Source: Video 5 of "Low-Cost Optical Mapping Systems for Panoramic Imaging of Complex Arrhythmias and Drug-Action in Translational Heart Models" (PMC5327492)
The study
The authors build three low-cost camera systems for fluorescence imaging of electrical activity over the outer surface of isolated, perfused hearts, and test them mainly in pig hearts.

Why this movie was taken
It tests System 3, in which one camera and six mirrors image the anterior and posterior surfaces of one Langendorff-perfused pig heart simultaneously. The two shapes side by side are these two views; which is which is not labelled. The heart is loaded with a voltage-sensitive dye (probably di-4-ANEPPS, judging by the filter), given blebbistatin to reduce contraction, and electrically paced rapidly (250 ms cycle length). The site of stimulation is not marked. Colours show normalized transmembrane voltage fluorescence, not calcium; no colour bar is shown, so which colour means depolarized is not stated. The camera was set to 350 frames per second; playback speed, clock and scale are not given.

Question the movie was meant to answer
How does the voltage signal vary over the two heart surfaces, in space and time, during rapid pacing?

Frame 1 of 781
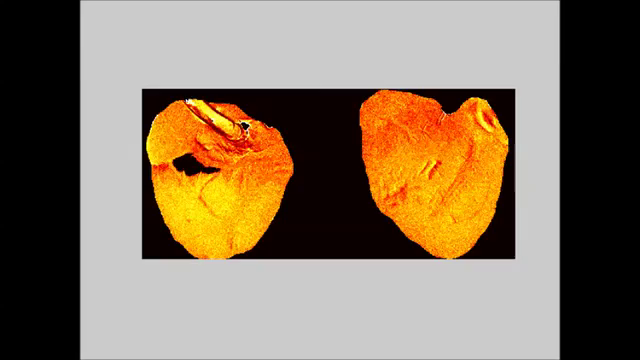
The ventricular muscle of this isolated pig heart is an electrically coupled sheet, and its surface is not all at the same voltage in this frame. In the view with the tube-like structure at the base (probably a great vessel or cannula), the apical two-thirds give a high normalized signal, and so does the outer margin of the basal lobe beyond the groove; the basal tissue between them is lower. The other surface is more even, lowest in basal muscle beside the notch. Part of the heart is therefore probably at a different phase of the action potential, but one frame cannot separate an advancing depolarization from recovery, especially with the polarity unstated. The sharp change across the groove near the base may mark the insulated boundary between atrium and ventricle. Fine branching lines are probably coronary vessels, and uneven dye or normalization could add fixed differences.

In working myocardium, sodium current drives the upstroke, gap junctions pass it to neighbouring cells, calcium current sustains the plateau, and potassium currents repolarize the membrane. Coronary perfusion keeps the cells alive, while blebbistatin blocks myosin so that motion distorts the voltage signal less. Pacing every 250 ms shortens the time for recovery, testing whether each beat still spreads and repolarizes in an orderly way over both surfaces.

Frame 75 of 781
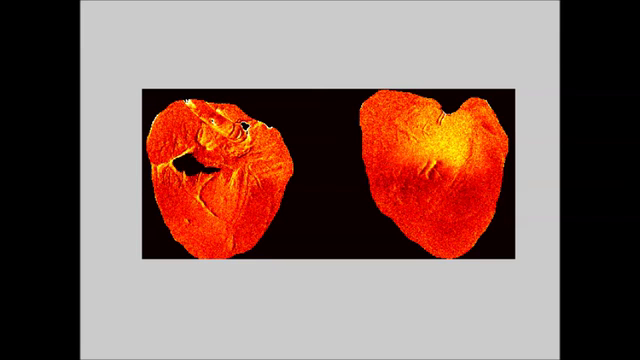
The ventricles finish repolarizing from one beat and then begin the next. On the surface without the tube, the signal falls first in basal muscle beside the notch, and this gradual, broad-edged decline spreads toward the apex. A compact region of high signal then appears at the notch and expands apically with a steeper edge, into muscle that has just reached its lowest signal. A slow fall and a quicker, localized rise fit high signal meaning depolarized, so the first frame probably showed late plateau or recovery.

Potassium currents are probably restoring resting voltage, freeing sodium channels from inactivation so that gap-junction current can trigger new upstrokes. The basal muscle recovers first, probably because it was also excited first; the pacing site may lie nearby, or the wave may break through there from deeper muscle. The other ventricular surface declines from its margins first and its central muscle last, without a clear new wavefront. The basal lobe across the groove also dims, from its inner part toward its outer margin, so it is probably recovering from an action potential of its own that began before the movie. Changing relief along the vessels probably reflects residual motion rather than voltage.

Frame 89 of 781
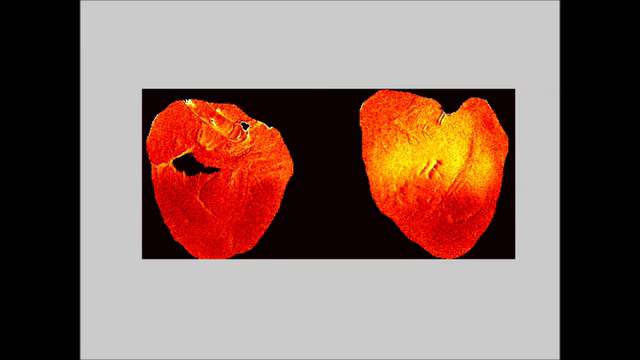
The new action potential is spreading from cell to cell across the ventricle. On the surface without the tube, depolarized muscle extends from the notch sideways to both margins and apically to about mid-ventricle, while the apical muscle ahead remains low. The basal muscle already excited stays high, as expected if calcium current is holding its plateau. The continuous advance, without a visible gap or reversal, suggests that the muscle ahead had regained enough sodium channels to conduct. The boundary is blurred, probably because the dye reports from some depth and the wave may run obliquely through the wall.

Meanwhile the other ventricular surface is still repolarizing: its central muscle, the late part, falls to low signal, and no clear front has arrived. One surface is therefore activating while the other completes recovery, consistent with a wave that has yet to travel around the heart. The outer basal lobes change little; they may be atrial tissue, insulated from this wave.

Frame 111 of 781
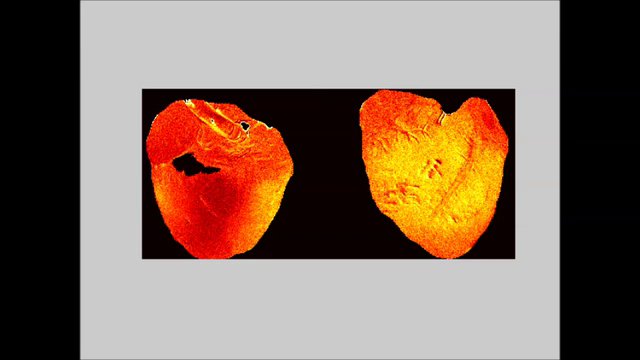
The depolarization wave has crossed one ventricular surface and is now wrapping around the heart onto the other. On the notch surface, the front runs from mid-ventricle to the apex, leaving nearly all the ventricular muscle depolarized at once. The earliest-activated muscle by the notch is slightly past its peak but still high, as expected when calcium current sustains a plateau longer than the wave's crossing time.

On the tube-bearing surface, the muscle first reaches its lowest signal, then depolarizes from both lateral margins inward. The margin farther from the dark gap leads and its front has advanced further; a central strip reaching toward the apex is still at rest. This supports the earlier idea of a wave travelling around the heart, rather than a separate source on this surface. The lag between sides probably reflects unequal path lengths or fibre-dependent conduction speeds. If the fronts meet, each should run into refractory muscle and stop. The basal lobes still do not join in, supporting their insulation.

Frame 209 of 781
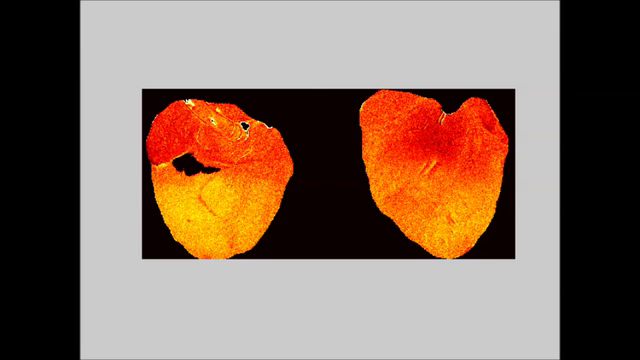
The ventricles complete activation, hold a plateau, and then begin recovering in roughly the order they were excited. On the tube-bearing surface, the two lateral fronts close quickly over the resting central strip, leaving briefly only a faint, less depolarized midline remnant. The muscle then stays uniformly high and no wave emerges beyond the meeting zone, consistent with the fronts annihilating in each other's refractory tissue. This surface then dims only slightly, probably as calcium current wanes and potassium current grows.

The notch surface, excited earlier, is further along. Its signal sags throughout, then falls most steeply beside the notch, and this low region broadens toward the margins and apex while apical muscle remains more depolarized. The slow decline after a fast rise strengthens the polarity reading, and the pattern resembles the first frame, supporting late plateau or recovery there. No new front appears yet. The basal lobes of the tube-bearing surface again stay low, while shifting wrinkles near its base probably reflect residual motion.

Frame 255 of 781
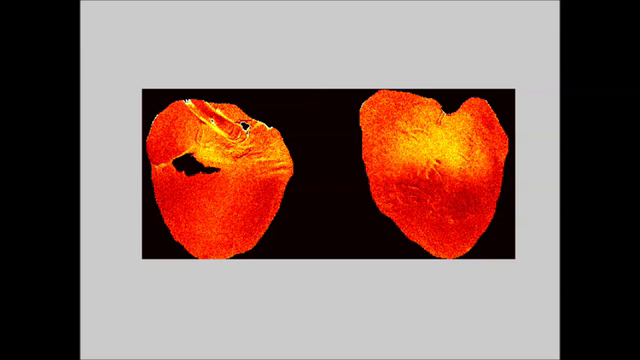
The paced ventricles repeat the cycle: one action potential recovers from base to apex on the notch surface, and the next starts at the notch before that recovery is complete. Muscle at the notch depolarizes again while the apex is still partly depolarized, so for a time the new wave follows the old wave's repolarizing tail. The apex reaches low signal before the front, now near mid-ventricle, gets there, so the muscle ahead has probably regained enough sodium channels to conduct. Starting again at the same site supports a fixed pacing or breakthrough site there, rather than a wandering re-entrant wave.

The tube-bearing ventricle repolarizes almost completely. Its earlier-activated margin falls first and a faint central strip falls last, so recovery again follows activation order.

Basal tissue also begins its own depolarization, about 25 ms after the wave starts at the notch if one paced cycle is 250 ms. Signal rises quickly and together between the tube and the dark gap and near the opposite basal margin, then stays high while the ventricle below falls. A sustained step with timing opposite to the ventricle is probably an atrial action potential, although sharpened tube edges and wrinkles show that motion adds to it.

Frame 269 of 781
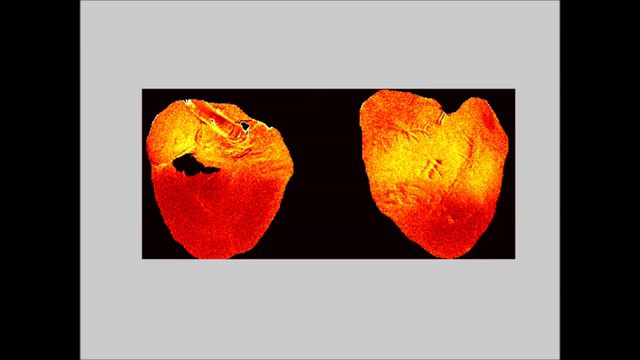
A separate wave of depolarization is probably crossing an atrium while the ventricle beneath it rests. On the tube-bearing surface, high signal spreads smoothly from tissue between the tube and the dark gap across the basal lobe toward its outer margin. This directional advance points to cell-to-cell conduction, although motion still distorts the wrinkled tissue near the tube. The ventricle across the groove instead falls to its lowest, now nearly even signal, as expected if the fibrous ring insulates it from the atrium. The lobe stayed quiet during the previous ventricular beat, so it probably follows its own rhythm, or receives only some beats backward through the AV node.

Meanwhile the paced wave on the notch surface reaches both margins and passes mid-ventricle, leaving mainly the apical muscle at rest. As in the previous beat, no front has yet arrived on the tube-bearing ventricle, so the activation sequence appears to repeat.

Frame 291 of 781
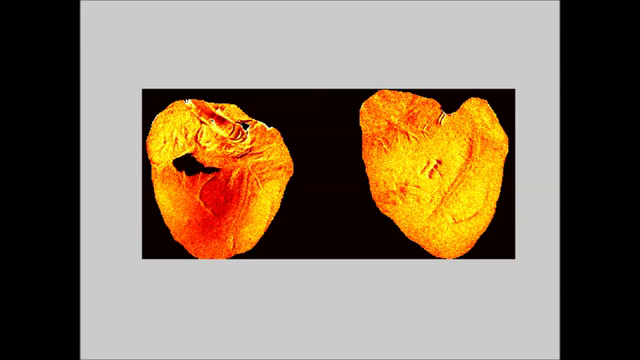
The paced wave finishes activating the notch surface and enters the other ventricular surface from its edges, repeating the previous beat. The apical muscle on the notch surface is the last to depolarize there, while the muscle by the notch has already sagged slightly into its plateau. On the tube-bearing surface the margin farther from the dark gap again leads, and the opposite margin follows. The apex is now rising too, so the most clearly resting muscle is a central patch below the gap. Excitation probably reaches this patch by several routes around the heart. Each site depolarizes about 175 frames after it did in the previous beat; if that is one 250 ms cycle, the interval shown lasts roughly 30 ms.

The basal lobe completes its rise and stays high while the ventricle is still activating, supporting a separate atrial action potential. Vessel relief sharpens even over resting central muscle, so contracting neighbours or the atrium probably tug on it, showing that blebbistatin leaves some motion.

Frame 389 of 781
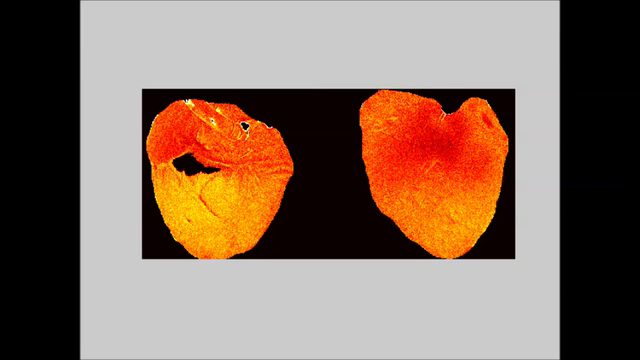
The ventricles finish activating, pass through plateau and begin recovering, while the presumed atrium completes its own action potential. On the tube-bearing surface, the resting central patch depolarizes quickly and no wave re-emerges, consistent again with fronts colliding. This ventricle then dims slowly, more on the earlier-activated margin, and is still largely depolarized.

The basal lobe instead repolarizes from the tissue near the tube and gap toward its outer margin, the direction in which it depolarized, reaching low signal while the ventricle across the groove stays high. This opposite timing strengthens the case for an insulated atrium. Its half-height action potential lasts about 135–150 ms, if one paced cycle is 250 ms, and the ventricle outlasts it. Its potassium currents probably end the plateau sooner; action potentials are also shorter in atrium than ventricle in guinea pigs [PMC10650485]. Relief near the tube also fades, probably as residual contraction relaxes.

On the notch surface, recovery again starts at the notch and broadens to about mid-ventricle, leaving the apex more depolarized. The pattern recurs about 175 frames after its counterpart, supporting stable one-to-one ventricular capture; no new front is visible yet.

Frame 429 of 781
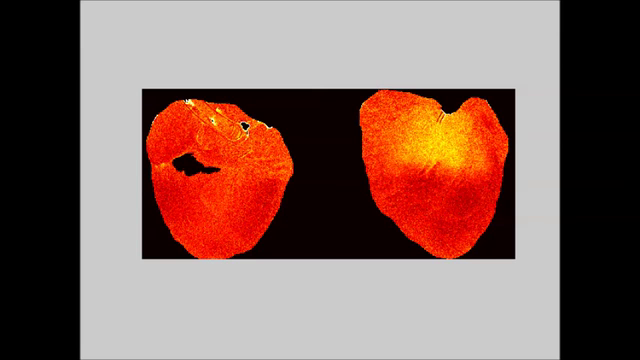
The third paced wave starts at the same notch while the previous action potential is still ending elsewhere, so the ventricle keeps following the stimulus beat for beat. Muscle at the notch has only just reached low signal when it depolarizes again, leaving little rest between beats. Excitation first extends obliquely toward the apex, then broadens to both sides until its front nears mid-ventricle. That early elongation may reflect faster conduction along fibres, though the wave could also be surfacing from deeper layers. Ahead of it, the repolarizing band moves apically and the apex reaches low signal before the front arrives, so the wave again probably meets excitable muscle.

The tube-bearing ventricle repolarizes from its earlier-activated margin, then the other, leaving a faintly depolarized central strip, as before.

The basal lobe finishes recovering and remains low, without the basal rise seen at nearly this stage of the last beat. The presumed atrium is therefore not following each ventricular beat at a fixed delay; it may keep a slower rhythm or receive ventricular beats backward with a changing delay.

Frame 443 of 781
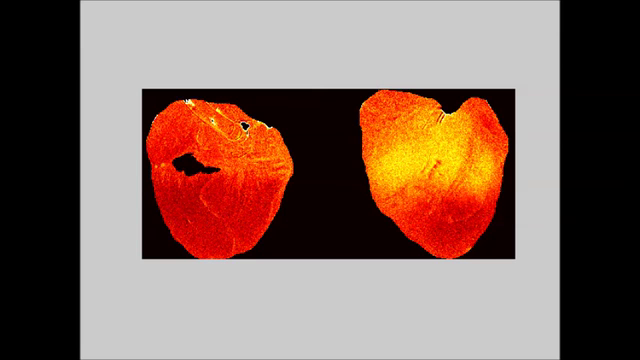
The third paced wave spreads to both margins of the notch surface and past mid-ventricle, while the apical muscle ahead stays at rest. The wave first broadens sideways, then advances apically without a visible gap. Even at this short cycle, enough sodium channels have therefore probably recovered to keep conduction continuous. Muscle near the notch stays depolarized behind the front, consistent with the early plateau. If about 175 frames make one 250 ms cycle, this takes roughly 20 ms.

The tube-bearing ventricle finishes repolarizing as its faint central strip fades, leaving nearly all of it at rest before a front arrives. Its vessel outlines sharpen although this muscle is not yet activated, so newly excited muscle elsewhere is probably starting to contract and pull on it.

The basal lobe beyond the dark gap stays low, but basal tissue near the opposite margin starts to brighten broadly, not only along its wrinkles. This is probably the beginning of another atrial depolarization, about 200 frames after the same tissue last rose and so later in its ventricular beat.

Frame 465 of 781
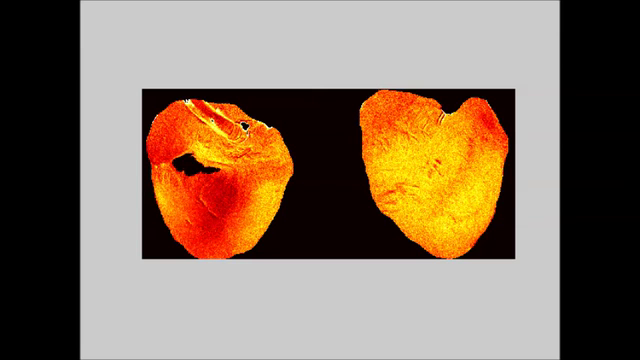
The third paced wave finishes crossing the notch surface and wraps onto the tube-bearing ventricle from both margins. The margin farther from the dark gap again depolarizes first, even before the notch-surface apex is fully excited, and the opposite margin follows. A resting central strip remains, with its apical end starting to rise. The same entry order in three beats suggests that conduction paths stay stable at this rate, without visible block.

The presumed atrium activates again: the rise near the opposite basal margin is joined by tissue between the tube and gap and begins spreading into the basal lobe, whose outer margin is still low. The atrium therefore responds on consecutive ventricular beats, only later this time. Its two onsets beside the gap are about 210 frames apart, against about 175 for the ventricle, favouring a slower independent rhythm or lengthening backward delay through the AV node. Sharpening tube edges show motion, so part of the basal rise may be mechanical. Fine wrinkles also sharpen on the notch surface after its muscle depolarizes, probably residual calcium-triggered contraction.

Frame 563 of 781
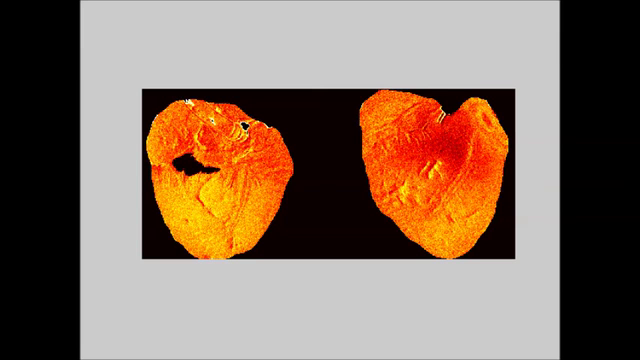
The ventricle completes its third activation on the tube-bearing surface, then enters plateau while the notch surface begins to repolarize. Its resting central strip depolarizes quickly and uniformly, again with no wave emerging afterwards. On the notch surface the signal sags slowly, then falls from the notch outward, leaving the apex more depolarized. This recovery recurs close to one ventricular cycle after its counterpart, so activation and recovery remain stable beat to beat.

The presumed atrium depolarizes from beside the tube to the lobe's outer margin, then repolarizes in the same direction, with that margin still higher now. Its later start makes its action potential overlap the ventricle's more than last beat, supporting shifting atrioventricular timing. The small lobe beside the notch also rises late and stays high as adjoining ventricle recovers, so it may be atrial, though motion distorts its edges.

Wrinkles along the groove sharpen most about 75 frames, or 105 ms, after the lobe's upstroke, then soften. A similar change followed the previous atrial wave at a different stage of the ventricular beat, so residual atrial contraction probably pulls on the groove, with some contribution from the ventricle.

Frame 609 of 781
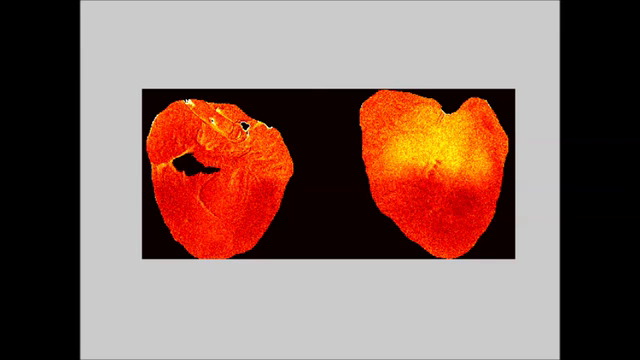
The fourth paced wave starts at the same notch, about 175 frames after the third, so the ventricle still captures one-to-one. Muscle beside the notch depolarizes while the apex is still partly depolarized. The new wave at first covers little area behind the old repolarizing band, then widens to both sides and reaches mid-ventricle as the muscle ahead falls to low signal. Its apical edge advances at a nearly steady rate, as in the earlier beats, so the small beginning mostly reflects spread from a small source rather than conduction held back by incomplete recovery. A wave surfacing from deeper muscle could look similar.

The tube-bearing ventricle repolarizes from its earlier-activated margin, then the other, leaving a faint central strip, so recovery still follows activation order.

The presumed atrial lobe finishes repolarizing and stays low. The small lobe beside the notch also dims as adjoining ventricle depolarizes, which supports its being atrial.

Wrinkles on the notch surface almost vanish before most of its muscle is re-excited, probably because residual contraction has relaxed and the surface has returned to its usual position.

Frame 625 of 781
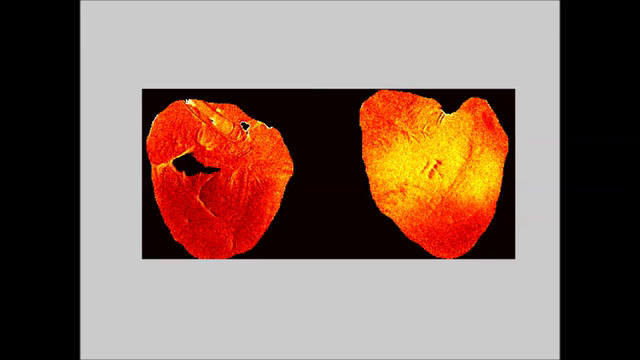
The fourth paced wave spreads to both margins of the notch surface and beyond mid-ventricle, then begins to reach the other ventricular surface. Apical muscle on the notch surface is still largely resting, while muscle behind the continuous front stays depolarized, so conduction again proceeds without visible block. On the tube-bearing surface the faint central strip fades to low signal as its late repolarization ends. The margin farther from the dark gap then starts to brighten while the rest is still quiet, the same entry point as in earlier beats.

Wrinkles and a groove sharpen within the newly depolarized notch-surface muscle, shortly after the front passes. This order would fit excitation–contraction coupling through the few cross-bridges that blebbistatin leaves working. But vessel relief on the still-resting ventricle sharpens at the same time, so passive pulling by the moving heart could explain both.

The basal lobe stays low. With atrial onsets about 210 frames apart, its next would not yet be due, so this silence is compatible with a slower rhythm but does not prove it.

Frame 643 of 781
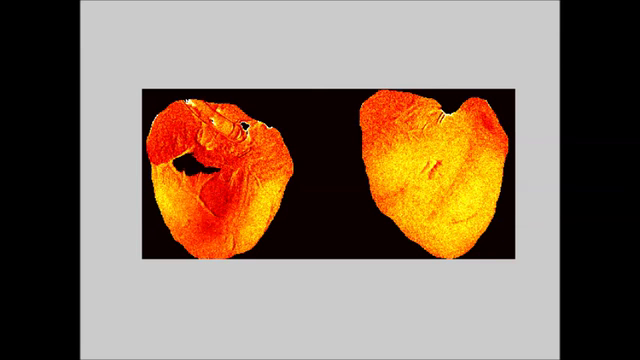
The fourth paced wave finishes exciting the notch surface while entering the tube-bearing ventricle from both sides. The notch-surface apex depolarizes last; muscle nearer the notch is already slightly past its peak, entering the plateau. The apical third lights up almost at once, within about 15 ms, nearly four times faster per unit length than the advance from the notch to this level. The wave is therefore probably also reaching that surface from below, through deeper muscle or Purkinje fibres, rather than only running along it.

On the tube-bearing surface, the margin farther from the dark gap leads, the opposite margin follows and then brightens quickly, and the apex rises later. The muscle still closest to rest is a central patch below the gap, with a weaker zone reaching toward the apex. This entry order has now held for four beats, so sodium channels probably recover enough each cycle to keep conduction paths unchanged. If 175 frames make 250 ms, the interval takes about 26 ms.

The basal lobe is still low. At this stage it was high two beats ago and just starting to rise last beat, so its timing is not fixed to the ventricle, favouring a slower atrial rhythm or lengthening backward AV delay.

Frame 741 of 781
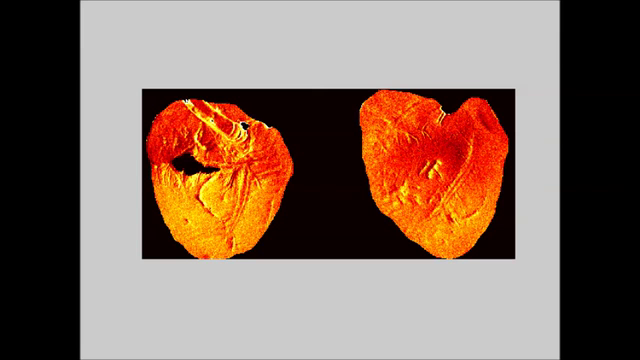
The ventricles complete their fourth activation and move through plateau into recovery, but the presumed atrium now misses its expected beat. On the tube-bearing surface the resting central patch depolarizes quickly, with no wave emerging afterwards, then the muscle stays high and dims slowly. The notch surface sags, then repolarizes fastest beside the notch, leaving the apex more depolarized, about 175 frames after the same stage last beat.

The basal lobe stays low throughout, although a rhythm with onsets 210 frames apart should have fired early here; the lobe beside the notch shows no late rise either. This argues against a regular slower rhythm. Conducted, conducted later, then quiet fits backward AV-nodal conduction that lengthens until a beat drops (Wenckebach), though so few beats cannot prove it and an irregular atrial rhythm would look similar.

Wrinkles sharpen strongly on both surfaces late in plateau, almost together and more than at this stage of earlier beats. They probably reflect whole-heart motion, not voltage.

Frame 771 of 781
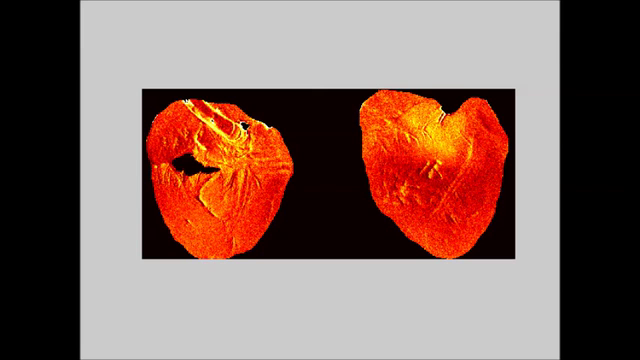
The fifth paced wave starts at the notch while the fourth action potential is still ending at the apex, so the ventricle keeps one-to-one capture. Muscle beside the notch first brightens faintly and almost in place, then strengthens and extends obliquely apically with a steeper edge. The same small beginning occurred in the earlier beats, as expected for a wave leaving a small source. A wave surfacing from deeper muscle may add to it, because the dye blends deeper light with the surface. Meanwhile the repolarizing band moves ahead of the wave and the apex falls to lower signal before the front gets there.

The tube-bearing ventricle repolarizes from the margin farther from the gap, then the other, as potassium currents end its plateau; its centre is still a little higher.

No front crosses the basal lobe, but tissue between the tube and the dark gap begins to brighten at the end. This is probably an early atrial onset, although sharp relief there shows that motion contributes. Notch-surface creases soften, probably as residual contraction relaxes.

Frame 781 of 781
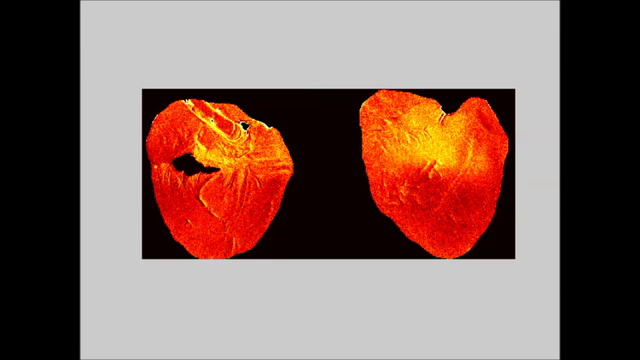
The fifth paced wave gains strength and broadens across the notch surface, while the rest of the ventricle completes recovery. Muscle below the notch depolarizes more strongly, and the wave then extends to both sides more than toward the apex, its front stopping short of mid-ventricle as the movie ends. The apex falls to lower signal ahead of it, and the tube-bearing ventricle dims almost evenly, so potassium currents have probably returned most of this muscle to an excitable state. Five starts at the same notch show stable one-to-one ventricular capture, with no sign of re-entry or of beat-to-beat alternation in the spread.

The presumed atrium is probably starting a new action potential: basal tissue between the tube and the gap brightens steeply together with tissue near the opposite basal margin, while the outer lobe stays low. The same paired rise began the atrial wave three beats ago, at nearly the same stage of the ventricular beat. An atrial beat returning early after a dropped one would fit Wenckebach-like backward conduction, but the recording ends before any wave crosses the lobe, and motion could contribute.

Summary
The ventricles act as one coupled sheet. Sodium current probably drives each upstroke, gap junctions pass it on, calcium current holds the plateau and potassium currents end it. High signal probably means depolarized, since it rises fast and falls slowly. Paced waves start at the same notch about every 175 frames (notch upstrokes near frames 48, 223, 399, 575 and 752). This fits a 250 ms cycle at 350 frames per second with each camera image shown twice, so the movie covers about 1.1 s of heart time.

Each of the first four waves crosses the notch surface toward the apex, then enters the other ventricular surface from both margins (frames 111, 291, 465, 643). The last resting muscle there, a central strip, depolarizes about 75 frames (105 ms) after the notch with no wave emerging, consistent with fronts colliding. Recovery broadly follows activation order (frames 1–75, 209–255, 389–429, 563–609, 741–771). The fifth wave is still spreading at frame 781. Basal tissue, probably atrium, depolarizes separately and not on every ventricular beat.

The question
During rapid pacing, voltage varies as a repeating travelling wave, with the two surfaces out of phase. At frames 255 and 429, muscle near the notch is depolarized while the apex ahead is low and the other ventricular surface has nearly recovered. At frame 625 the wave is past mid-ventricle, with the other surface still mostly at rest. Frame 781 returns to the early stage. Capture is one-to-one, and timing repeats within about two frames at most ventricular sites, without visible re-entry, block or alternation.

The movie answers this clearly for the order of events, but only partly overall. The stimulus site, view identity and scale are missing, normalization prevents comparing absolute voltage, and residual motion distorts the signal.

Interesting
First, the presumed atrium is recovering at frame 1, fires near 241–269, fires again later in its beat near 443–479, stays silent through 741 and seems to start again near 773. In the paper's fibrillation movie with the same two views, the lobe also fires as discrete waves, irregularly spaced, while the ventricle is disorganized. This strongly supports separate atrial activity. The pattern here repeats over about three ventricular beats, as in 3:2 Wenckebach-like backward AV-nodal conduction, but an irregular atrial rhythm could also do this. Confidence is high for separate activity and low for Wenckebach. Atrial electrograms, changed pacing rates and AV-node ablation would test it.

Second, the front advances steadily from the notch for about 75 ms, then the apical third of that surface depolarizes within about 15 ms, in all four complete beats. The wave may reach the apex from below, through deeper muscle or Purkinje fibres. Confidence is high for the speeding-up and low for its cause, since surface curvature also alters apparent speed. Intramural electrodes and pacing at other sites would separate these.

Third, motion persists despite blebbistatin, but wrinkles do not simply follow the paced ventricular beat. Wrinkles near the groove change about 75–80 frames after each full atrial wave (near 340 and 540), partly resembling changes after atrial waves in the fibrillation movie, whereas the strong wrinkling near 741 follows none. Atrial contraction, ventricular contraction and whole-heart movement probably all contribute; confidence is moderate. Motion tracking with simultaneous calcium imaging, and higher blebbistatin, would test this.

